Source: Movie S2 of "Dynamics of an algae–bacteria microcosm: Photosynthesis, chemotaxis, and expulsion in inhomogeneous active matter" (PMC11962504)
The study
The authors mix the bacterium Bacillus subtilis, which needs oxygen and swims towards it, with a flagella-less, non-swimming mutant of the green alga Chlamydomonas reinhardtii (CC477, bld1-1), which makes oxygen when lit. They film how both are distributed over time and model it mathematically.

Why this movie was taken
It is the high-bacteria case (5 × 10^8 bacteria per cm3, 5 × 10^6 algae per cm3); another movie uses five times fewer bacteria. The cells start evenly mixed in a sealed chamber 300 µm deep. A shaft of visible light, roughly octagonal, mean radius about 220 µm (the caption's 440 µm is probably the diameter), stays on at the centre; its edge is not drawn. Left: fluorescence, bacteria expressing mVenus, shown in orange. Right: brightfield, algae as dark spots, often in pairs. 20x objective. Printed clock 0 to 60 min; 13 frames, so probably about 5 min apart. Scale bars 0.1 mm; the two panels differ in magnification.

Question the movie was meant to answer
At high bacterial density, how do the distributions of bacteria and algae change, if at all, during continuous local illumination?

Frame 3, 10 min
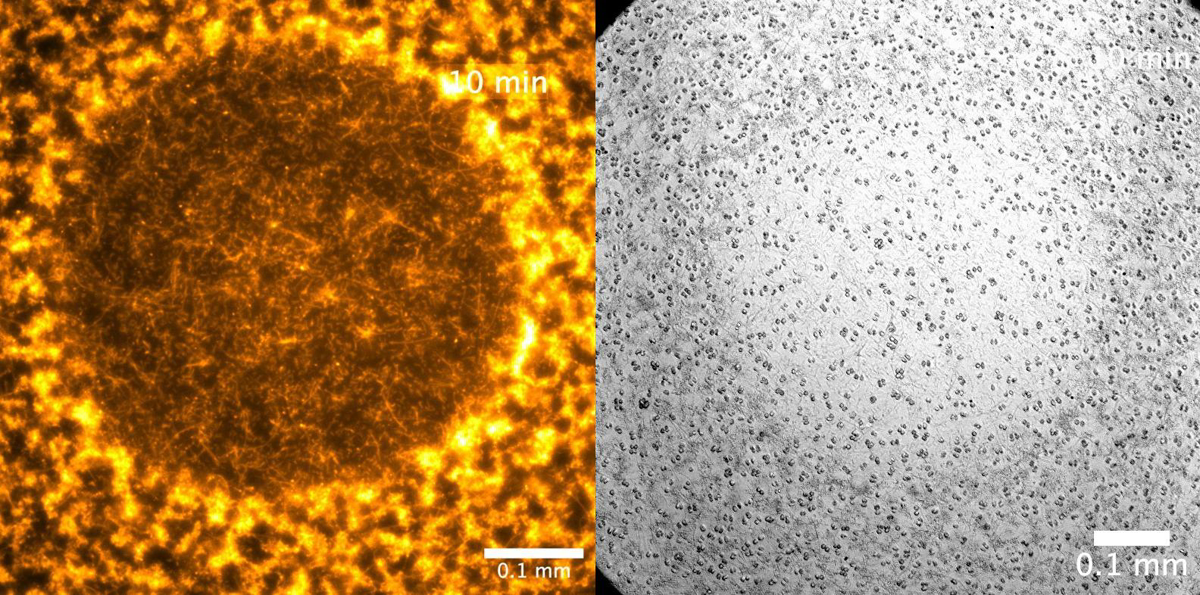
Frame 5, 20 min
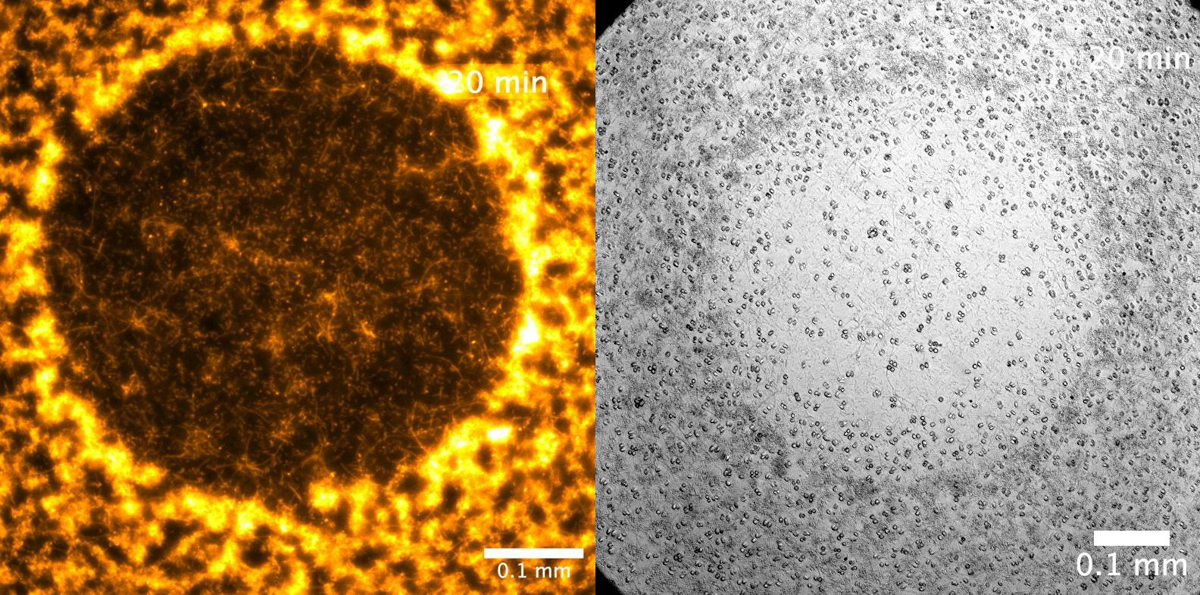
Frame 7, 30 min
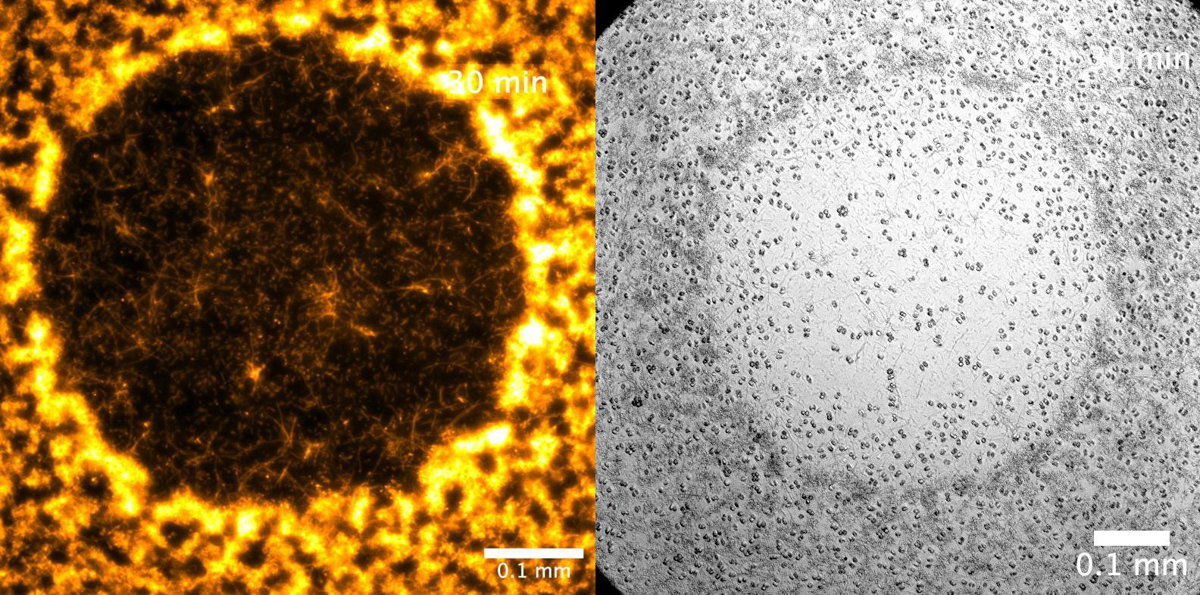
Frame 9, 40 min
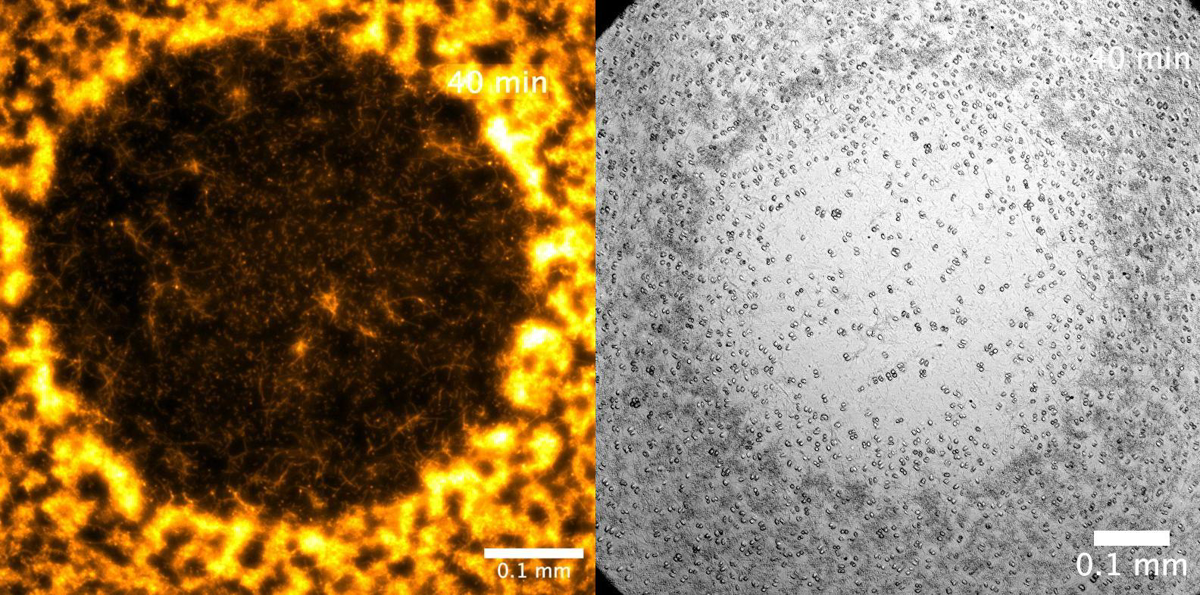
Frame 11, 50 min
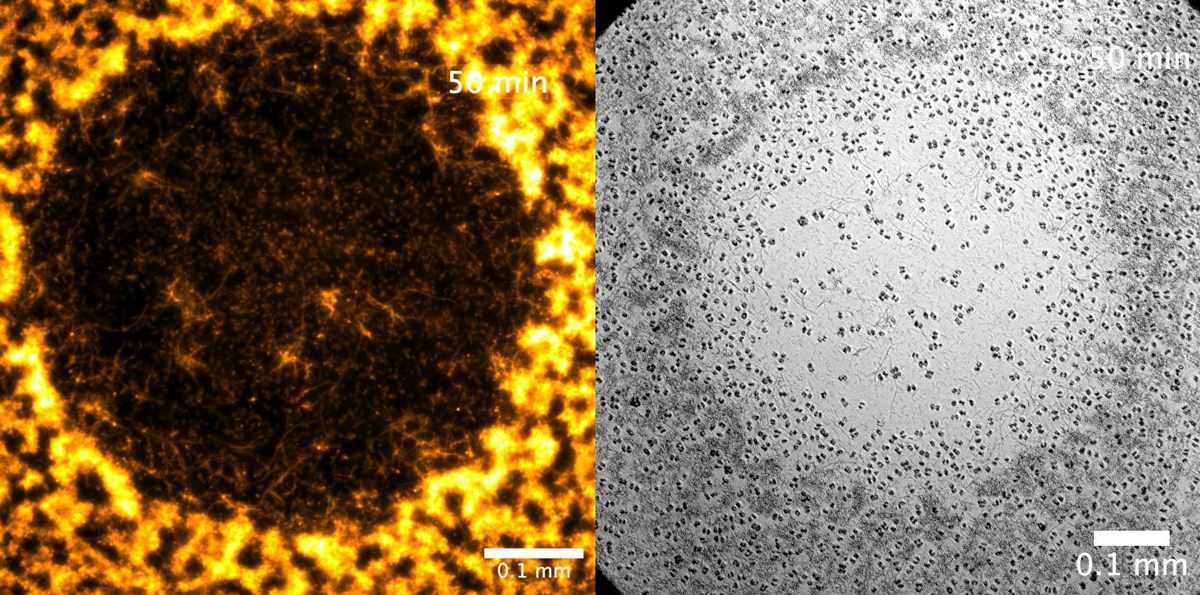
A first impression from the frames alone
Bacteria end up depleted around the oxygen producers and piled up at the margin of the lit zone. Seen: the mVenus haze inside the disc falls from 5 min onward and a bright rim closes by about 20-25 min, with matching brightfield haze at the same edge. Known: B. subtilis swims up oxygen gradients, so simple aerotaxis predicts a bright centre. Inference: swimming speed set by oxygen (fast inside, stalled outside) outweighs the directional bias. Bacteria then collect where they are slow, as with other swimmers whose speed varies in space. An early gathering shorter than 5 min could have been missed.

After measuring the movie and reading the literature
Bacteria leave the lit disc and ring it
In one movie with many oxygen-seeking bacteria and lit algae in a sealed chamber, the lit disc empties of bacteria and a dense ring of largely motionless ones builds just outside it; the authors already report this, and the movie cannot settle whether the bacteria get stuck there or are pushed out.

The deciding experiments are missing from these files: swimming speeds, oxygen, depth and mutants. The mechanism is therefore untested, and the one proxy I could measure is mixed.

The observation itself is real in this one movie. At high bacterial density the lit disc loses mVenus signal in 16 of 16 angular sectors by 5 min, and a rim brighter than the disc stands in 16 of 16. The interior falls from 0.36 at 5 min to 0.046 at 60 min, while the region beyond 280 µm does not fade. The rim exceeds the dark surroundings in 12 of 12 measurable sectors at 5 and 20 min, but in only 5 of 12 at 60 min in a fixed band, because it moves outward and weakens. Brightfield shows the same edge and the same clumping outside. At five times fewer bacteria, Movie S1 shows the reverse, a central gathering.

The first reader inferred that bacteria swim inside, stall outside and collect where they are slow. The stall is well supported: the outside pattern freezes by about 15 min, and the paper says most cells there are immotile. Collection by trapping is less sure. Between 10 and 20 min the rim brightens slightly while its structures stay put. But from 5 to 10 min, when more of it is forming, 17 of 19 matched windows at 260-300 µm move outward, by 7 µm on average. Late outward shifts of 12 µm at the inner face are about two thirds accounted for by erosion alone, and not at all at 300-400 µm, where 1.6 µm remains. Some outward movement is therefore genuine, which favours a share of the authors' expulsion. I put both processes acting together at about 45%, trapping alone at 25% and expulsion alone at 20%. Stalled cells settling into focus probably add contrast, since total light is not conserved.

The source paper reports the phenomenon outright as Type II dynamics. It shows it in Fig. 2C, plots it in Fig. 3C, repeats it twice in SI Fig. S3 and attributes it to hypoxic, dormant cells expelled with the algae. Figs. 1, 4, 5 and 6 add set-up, low-density algal tracks and models. The nearest other result is in E. coli droplets, where an anoxic, immotile core acts as a sink and cells pile up at its periphery.

Verdict: observation confirmed, stalling supported, dominance of speed over aerotaxis not shown, finding already in the source. Fast single-cell imaging of the rim in the first 10 min, with z-stacks and an oxygen sensor, would settle the remainder.

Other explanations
1. Trapping alone (first reader's form: fast inside, stalled outside, collecting where slow). About 25%. For: frozen outside, no movement at 10-20 min, E. coli analogue with measured oxygen. Against: outward movement at 5-10 min and the residual at 30-50 min.
2. Authors' reading alone: cells in the lit disc become hypoxic and dormant, then are expelled like the algae. About 20%. For: the outward movement just named; algae do leave (central blobs 43 to 13). Against: no persistent texture inside (may be low contrast); their fit puts the peak further out than the data; hypoxia should be worse in the dark.
3. Settling or vertical redistribution as main cause, about 7%; likely adds to the contrast, since total light is not conserved. Alone it does not explain a rim brighter than the rest of the dark region.
4. Bleaching, direct light damage or light-avoidance, about 3%. Outside does not fade, brightfield shows the same edge, and the same lamp gives central gathering in S1. But there is no algae-free control under the light shaft at this density.
5. Simple aerotaxis to a central maximum: not seen in any frame from 5 min on; a gathering before 5 min is not excluded, and the authors' model contains one (Fig. 5C right).

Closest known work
Nearest: PMC11962504 (source, opened): the same observation, with hypoxic loss of motility; it says dormant cells are expelled from the lit disc.
Nearest elsewhere: PMC12541401 (opened): E. coli in droplets with oxygen measured; immotile concentrated core, dilute motile shell, cells piling up at the core periphery and depleted from the shell, core settled on the bottom, sometimes eroded away. Differs in species, oxygen from air not algae, inverted geometry. It cites the source's preprint.
PMC6092124 (opened): light-powered E. coli gather where slow; no oxygen or taxis.
PMC7960630 (opened): theory; speed rising with attractant gives drift that can exceed chemotaxis.
PMC5516866 (opened): B. subtilis moves up oxygen gradients; passages found do not settle speed against oxygen.
PMC5823856, PMC6534614 (abstracts only): painting with bacteria; density against speed.
Left as new: only the rim-movement measurement in one movie, which is mixed.

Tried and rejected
- My first reading, that the ring 'thickens in place': withdrawn for the main build-up, after the 5-10 min step showed outward movement; it holds only for 10-20 min.
- Late outward shift as proof of pushing: an erosion-only control reproduces about two thirds of it at the inner face (8.0 of 12.0 µm), half at 260-300, none at 300-400.
- Uniform bleaching or exposure drift as cause; repeated frames and stage drift.
- First brightfield profile was dominated by uneven lighting; replaced in a check. First displacement script returned nothing.
- Mass balance: undecidable, open field and clipping.
- Bright centre at 60 min is a local clump, not a gathering.

